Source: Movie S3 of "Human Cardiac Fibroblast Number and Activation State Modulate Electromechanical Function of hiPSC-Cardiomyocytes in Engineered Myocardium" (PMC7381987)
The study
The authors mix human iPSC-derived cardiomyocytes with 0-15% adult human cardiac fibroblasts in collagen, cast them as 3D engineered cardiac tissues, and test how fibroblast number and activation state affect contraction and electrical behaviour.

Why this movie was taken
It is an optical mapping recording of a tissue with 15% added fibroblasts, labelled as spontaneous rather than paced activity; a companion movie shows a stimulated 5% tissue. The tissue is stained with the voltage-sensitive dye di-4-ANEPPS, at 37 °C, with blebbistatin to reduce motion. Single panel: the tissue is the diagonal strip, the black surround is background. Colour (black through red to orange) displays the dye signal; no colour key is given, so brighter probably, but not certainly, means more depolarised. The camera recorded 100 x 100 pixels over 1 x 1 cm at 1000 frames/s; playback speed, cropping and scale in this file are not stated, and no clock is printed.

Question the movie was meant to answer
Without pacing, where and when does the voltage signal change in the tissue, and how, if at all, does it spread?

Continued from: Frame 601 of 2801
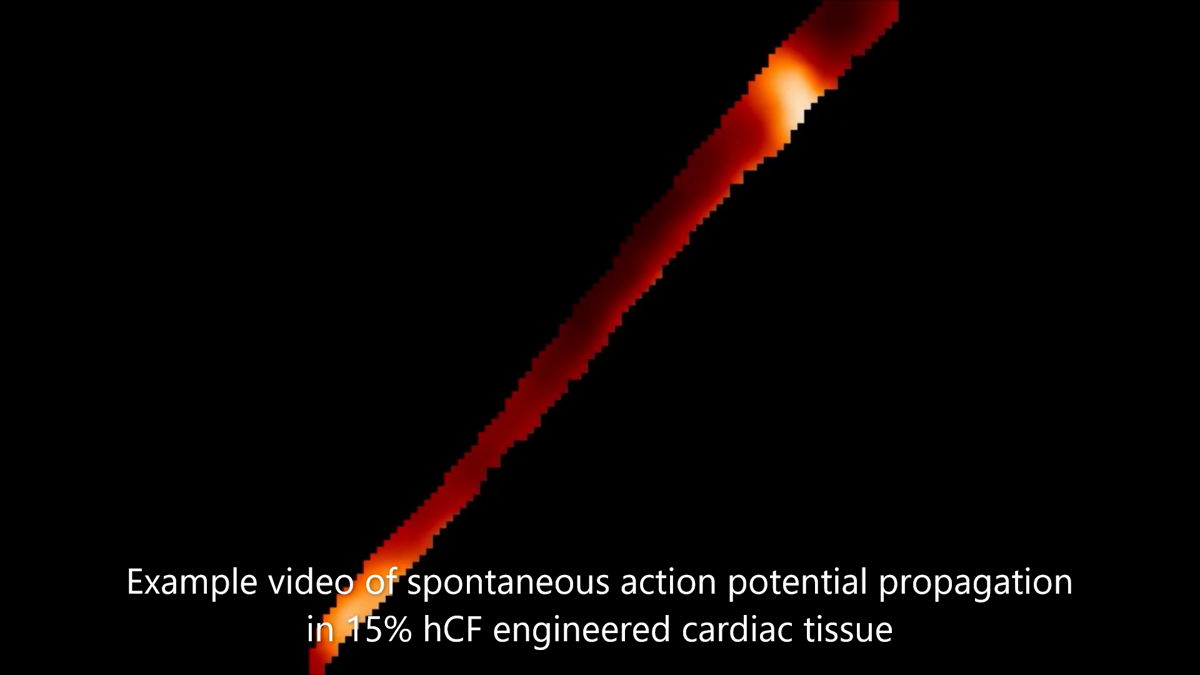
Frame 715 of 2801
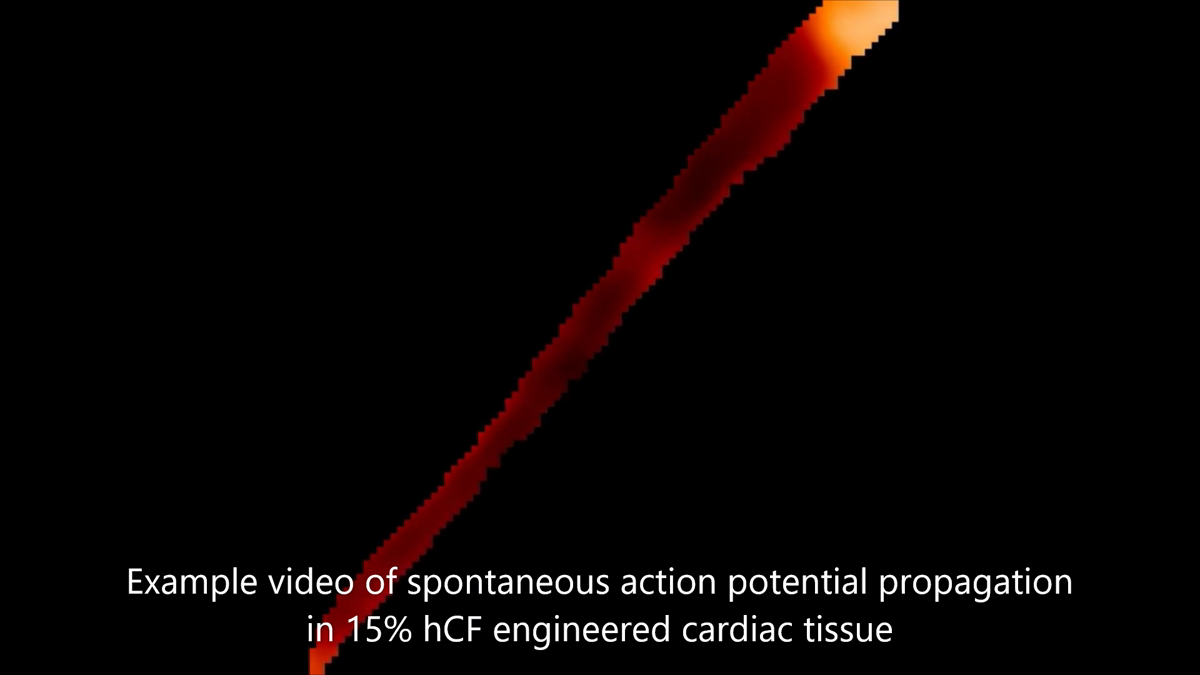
The pacemaker group is probably starting a third beat. After the body of the strip has rested, myocytes at or near the earlier origin brighten faintly, first along one margin and then across the strip, with dim tissue on both sides. A patch reaching across is harder to explain by motion than the marginal glow before it, but it is still weak and must grow and spread to confirm a beat. Its onset comes roughly 340 frames after the previous one, close to the first interval, so a regularly self-firing focus fits well. Neither departing wave visibly returned to trigger it.

The second beat is leaving. Cells in the narrow half repolarise until only a small remnant glows at the tip, while the slower partner has reached the wide end's visible limit. Its front again takes about 310 frames to get there, so only the narrow half finished early. This favours a local head start from the second activation site over faster conduction throughout the tissue. That site has not fired again yet.

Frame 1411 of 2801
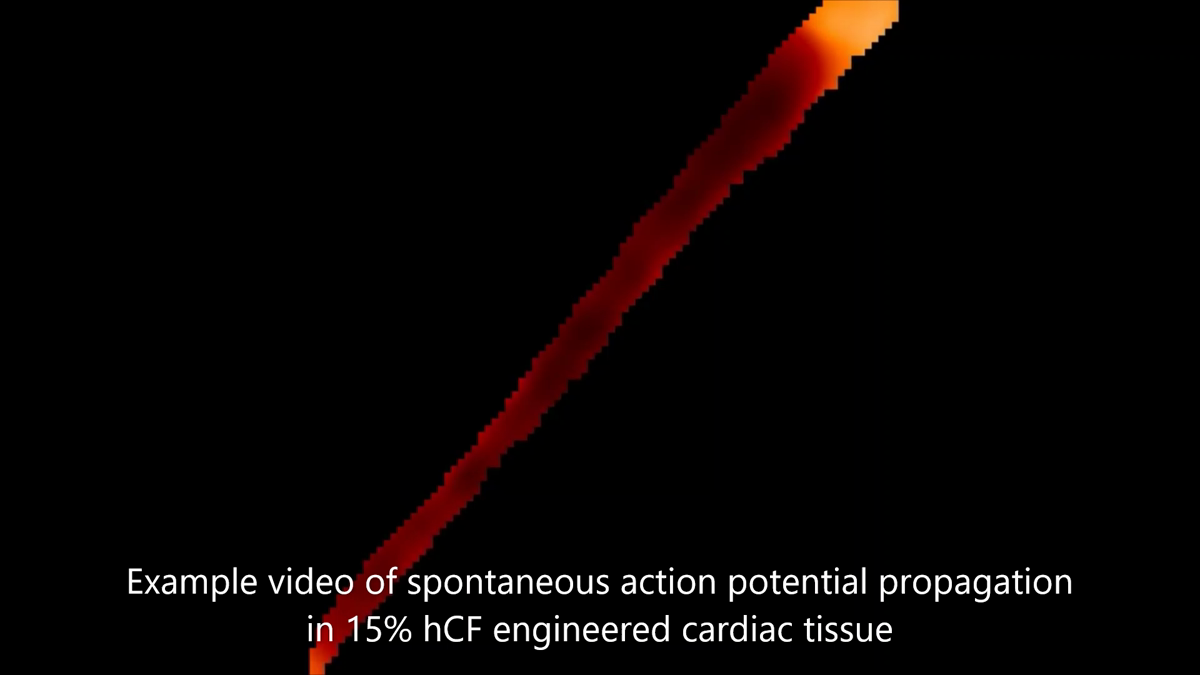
The tissue completes two more beats, and they differ. The pacemaker group still fires two-fifths of the way from the wide end, and each pair of waves takes slightly more than one cycle to clear. The third beat runs unaided: its patch splits into two waves, and the one toward the narrow tip crosses the whole narrow half through tissue that stays dim ahead of it, reaching the tip late, as in the first beat. In the fourth beat the second site again activates ahead of the oncoming front. The gap fills, then an inner remnant fades while one band reaches the tip about 55 frames earlier. The slower partner is only now leaving the wide end.

Return at the same place and nearly the same phase makes the second site a real feature and a freely drifting focus less likely. It has taken part in beats two and four but not one and three, so every-other-beat activation is possible. A deeper conduction path that fails on alternate beats, or a focus entrained by the pacemaker, would fit. The next discharge is not yet clear.

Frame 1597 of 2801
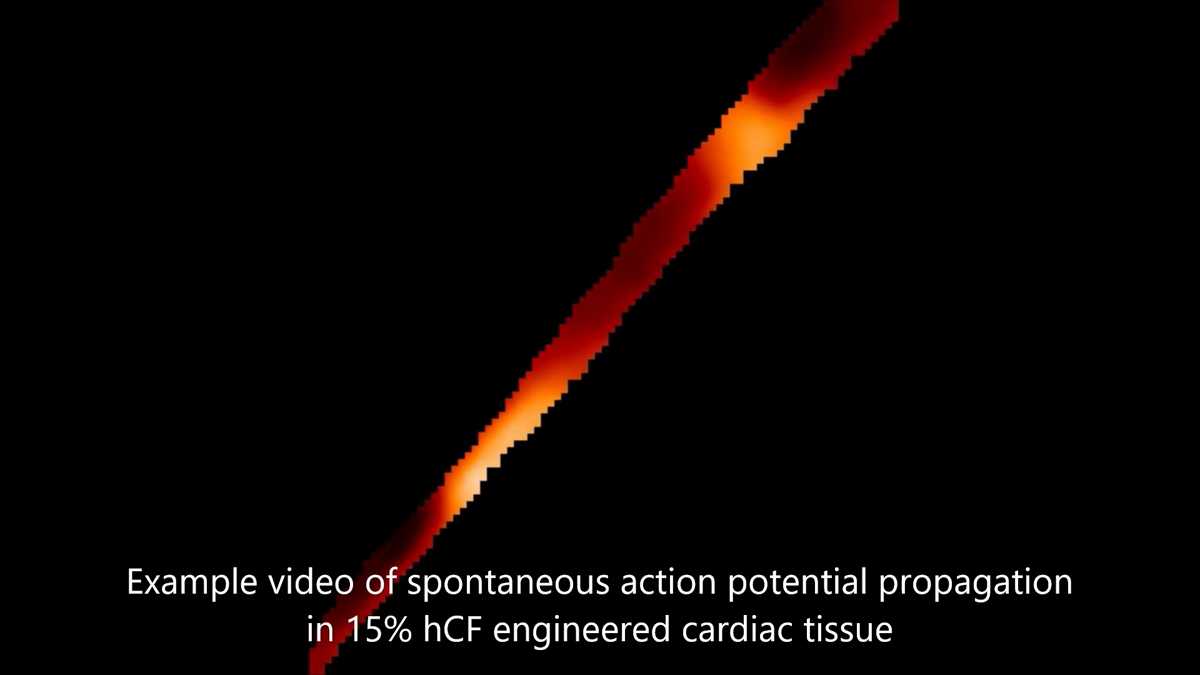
The pacemaker group has fired again, and this beat is running without help from the second activation site. Once the tissue has rested, myocytes two-fifths of the way from the wide end depolarise across the strip. Their patch lengthens, dims in the middle as the origin repolarises, and splits into two outgoing waves. The wave toward the narrow tip has again travelled about one and a half times as far as its partner, so the conduction difference persists. Ahead of it the tissue stays dim, although in the second and fourth beats the second site had already fired by this phase.

The second site has now been absent from beats one, three and five and present in two and four, so every-other-beat activation fits well, perhaps because a deep path or entrained focus needs two cycles to recover. Its absence in this beat shows again that ordinary surface conduction carries the wave through the strip's middle into the narrow half unaided.

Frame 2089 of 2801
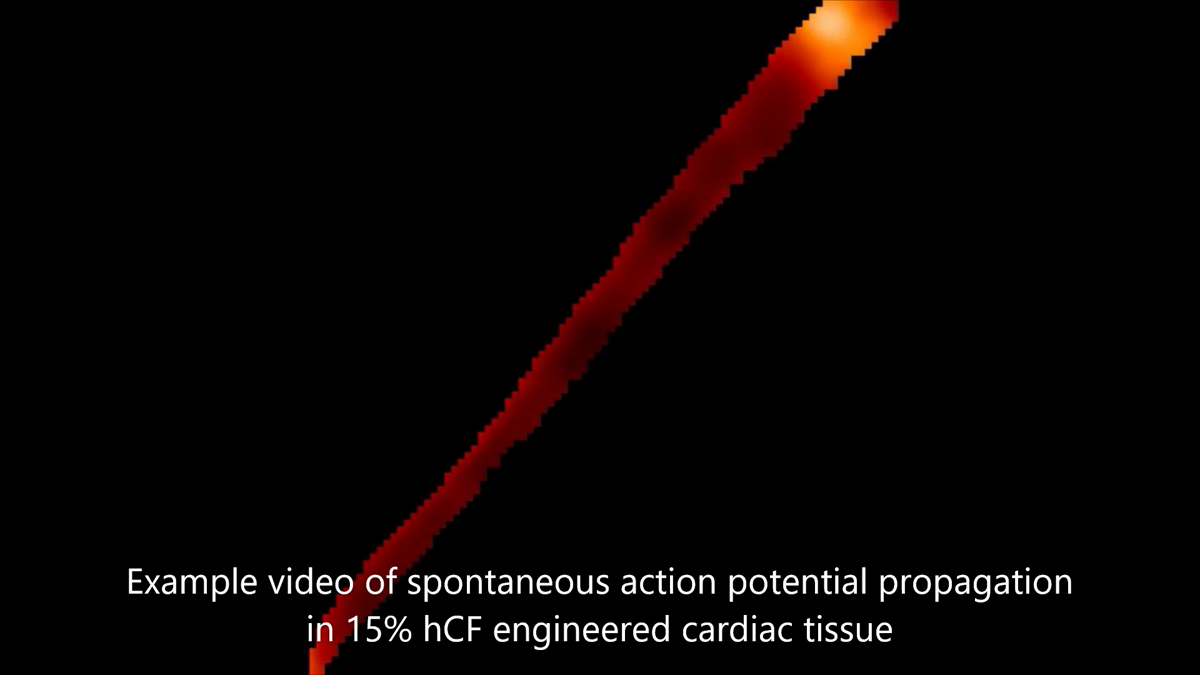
The second activation site has joined again, which supports every-other-beat participation. After the unaided pair of waves clears, the pacemaker group fires near its usual origin. As its patch lengthens, a small separate patch appears in the narrow half, ahead of the front, and soon spans the strip there with dim tissue still between the two. It comes about 70 frames after the pacemaker discharge, when surface conduction would need roughly 130 to reach it. Within about 20 frames the gap fills. The long zone then dips partway along, an inner remnant fades, and one band nears the tip early, as after the earlier collisions. The slower partner still crosses the wide end at about its previous pace, so the help is local.

The tissue now rests except for that departing wave and a trace at the tip; at a similar phase after the unaided beat the tip was still broadly active. A deep path or entrained focus that takes part in one beat and fails the next, such as 2:1 block from slow recovery, would fit. Fibroblast involvement is untested here.

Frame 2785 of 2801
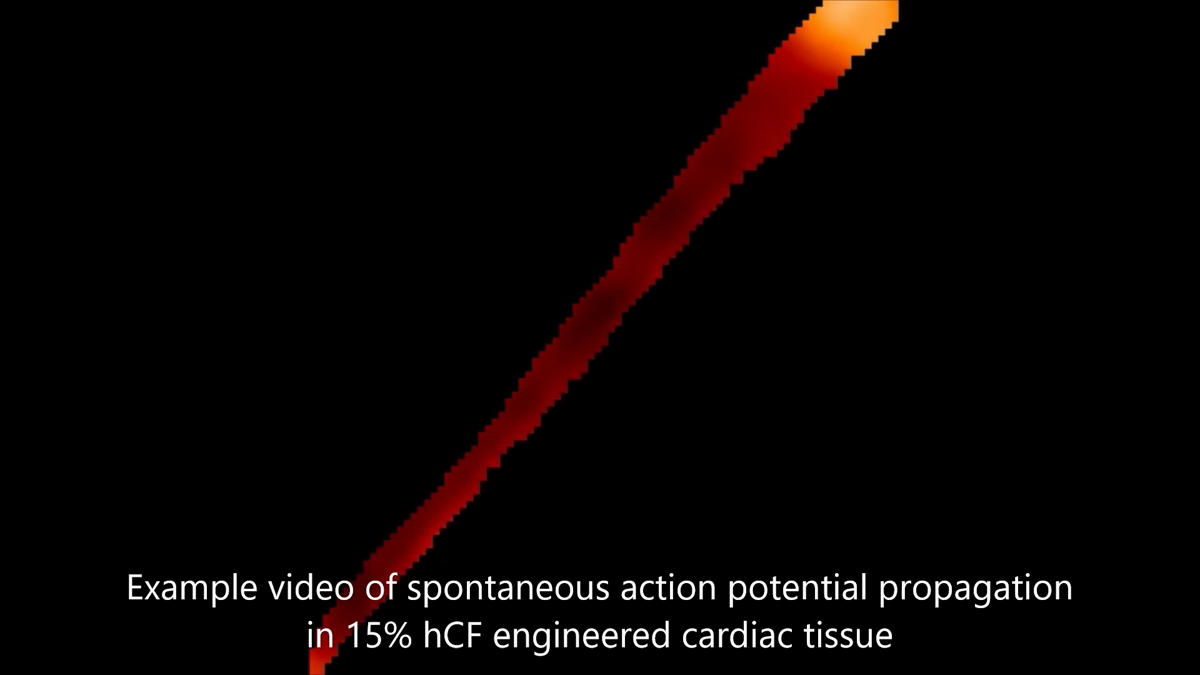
The tissue completes one unaided and one aided beat. In the seventh beat the pacemaker group fires at its usual origin and the two waves separate; the one toward the narrow tip crosses the narrow half alone and leaves the tip broadly active late, as unaided beats do. In the eighth, while the pacemaker's patch is lengthening and splitting, a weak patch appears in the narrow half with dim tissue still between them. The gap fills, the long zone dips, the inner remnant fades where the fronts probably met and cancelled, and one band reaches the tip early. The slower partner is only now leaving the wide end.

Alternate-beat participation is now consistent across eight beats. The second site's lead has also grown: it follows the pacemaker by about 78, 74, 69 and now 59 frames. A path with one fixed delay would not shorten like this, so the path's conduction is changing or the site is partly autonomous, reset by each unaided wave.

Unpaced, this tissue is driven mainly by one regular focus, without visible reentry; the fibroblasts' part needs comparison tissues.

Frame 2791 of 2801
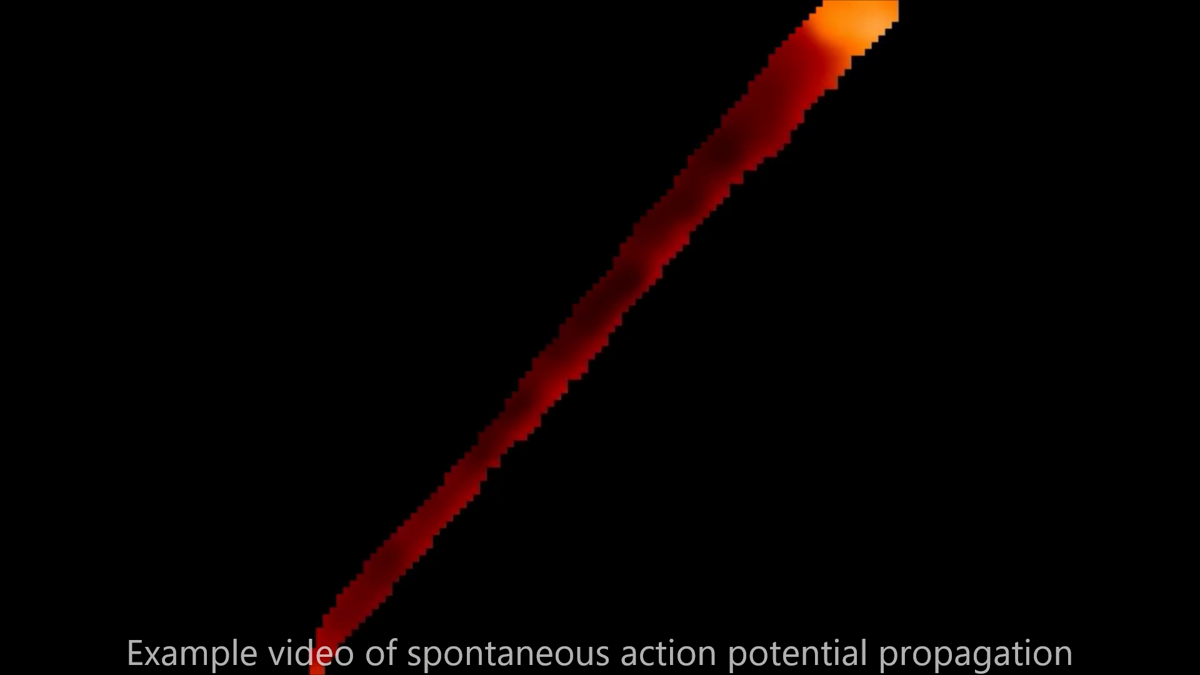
The tissue is still resting between beats, and no new discharge is visible. At the wide end, the inner edge of the excited zone draws slightly further outward, so the slower wave's tail is probably still repolarising there. The trace at the narrow tip weakens a little, as expected for its last cells recovering. The caption fades at the same time, so editing could account for part of any small brightness loss.

Along the middle of the strip, one margin brightens while the facing margin darkens over a long stretch within a few frames. Conduction this slow would hardly activate that length at once, so slight sideways motion left despite blebbistatin is the likelier cause. A similar streak preceded earlier beats, but without a patch spanning the strip at the pacemaker site I would not call this the next one. The single-focus picture is neither strengthened nor weakened.

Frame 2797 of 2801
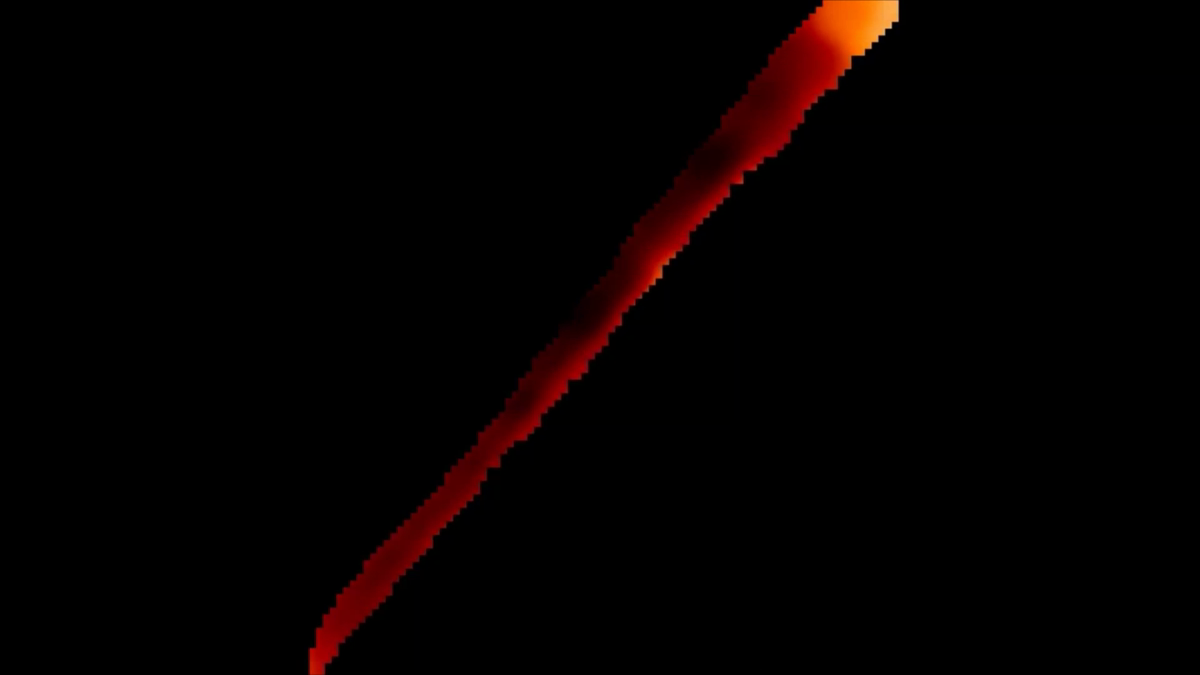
The pacemaker group may be at the very start of another beat, but the tissue has not confirmed it. The marginal streak strengthens and sharpens into a small bright spot near the usual origin, the same order, streak then spot, that opened an earlier beat. The timing nearly fits: earlier cycles lasted about 343 to 355 frames, which would place the next visible onset roughly 10 to 20 frames from now, so this spot is slightly early. Against a beat, too, the facing margin darkens along much of the same stretch, as sideways motion would produce, and the signal has not spanned the strip or spread lengthwise. Early depolarisation with motion superimposed is my best guess.

The slower wave is still leaving: its inner edge retreats slightly while myocytes at the wide end's visible limit brighten. Since these cells and the margin brighten as the caption disappears, the editing fade I suggested earlier is unlikely to explain tissue signal changes. The second activation site shows no patch.

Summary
Human iPSC-derived cardiomyocytes in this unpaced strip fire by themselves and excite their neighbours, probably through gap junctions. The fibroblasts are not separately visible. One pacemaker group, about two-fifths of the way along the visible strip from the wide end, first fires around frame 31. Its patch spans the strip by frame 85. By frame 169 the origin is repolarising and two waves travel apart, reaching the visible ends around frames 320-350. New beats begin near frames 373 and 715, and eight beats start at the same place, 343-355 frames apart. The wave toward the narrow tip covers about one and a half times its partner's distance in the same time, and the partner slows by roughly a quarter as the strip widens.

In alternate beats a second site, about two-thirds of the way along, activates ahead of the front (frame 487). The facing fronts probably meet and cancel, leaving a remnant that has faded by frame 601. The beats ending around frames 1411, 2089 and 2785 repeat this pattern, whereas the first, third, fifth and seventh (as at frames 169 and 1597) run unaided. Sideways motion probably causes many brief marginal streaks. Frame 2797 may show a ninth beat starting, still unconfirmed.

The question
The movie answers this clearly for the main pattern. Without pacing, the signal rises first at one repeated site (frames 31, 373, 715) and spreads both ways as bands with repolarising tissue behind (frames 169, 259, 1597). In the unaided beats activation time rises steadily from the origin to both ends; in the aided beats the narrow half is also activated early from the second site (frame 487), which brings the wave to the tip about 55 frames sooner. No reentry is visible.

Absolute rate and velocity are not stated but can be estimated. The companion movie's paced beats are 999 frames apart; if that is 1 Hz pacing, one file frame is one camera frame, or 1 ms. The recording appears uncropped vertically, giving about 13 mm of visible strip. On those assumptions this tissue beats every 0.35 s, each point stays excited for roughly 70-95 ms, and the waves travel at about 1.6 and 2.8 cm/s. The paced 5% tissue conducts several times faster with about twice the excited duration, but rate, pacing and tissue all differ. Brightness as depolarisation is supported by that paced control, which brightens from one end. One tissue cannot show what 15% fibroblasts cause.

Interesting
First, the second site joined beats two, four, six and eight and missed the odd ones. It followed the pacemaker by 78, 74, 69 and 59 frames, so a path with one fixed delay fits poorly. It fired about 275-295 frames after each unaided wave passed, yet stayed silent for about 405 frames after its own discharge, so a freely running focus fits poorly too. A deeper path conducting 2:1 with changing speed, or a focus modulated by passing waves, remains possible. I am confident of the alternation, not of its cause. Mapping both faces while pacing at slower and faster rates would test it: slower pacing should restore 1:1 conduction if recovery is limiting.

Second, the waves travel at unequal speeds from one origin. Widening, cell alignment, coupling or fibroblast density could explain this. I am confident of the difference, less so of its cause. Pacing each end, then staining for connexin-43, myocytes and fibroblasts, would help.

Third, the pacemaker keeps its place and rhythm, suggesting a stable local niche, perhaps nodal-like myocytes or myocytes depolarised by fibroblasts. In a model of rat myocyte strands, 5-30% myofibroblasts mainly slowed conduction, and spontaneous activity appeared only above 40% (PMC5081362), so at 15% a fibroblast-driven focus would probably need local clustering. The location is well supported; the niche is a guess. Local HCN4 and fibroblast staining, ivabradine and matched 0% tissues could test it.

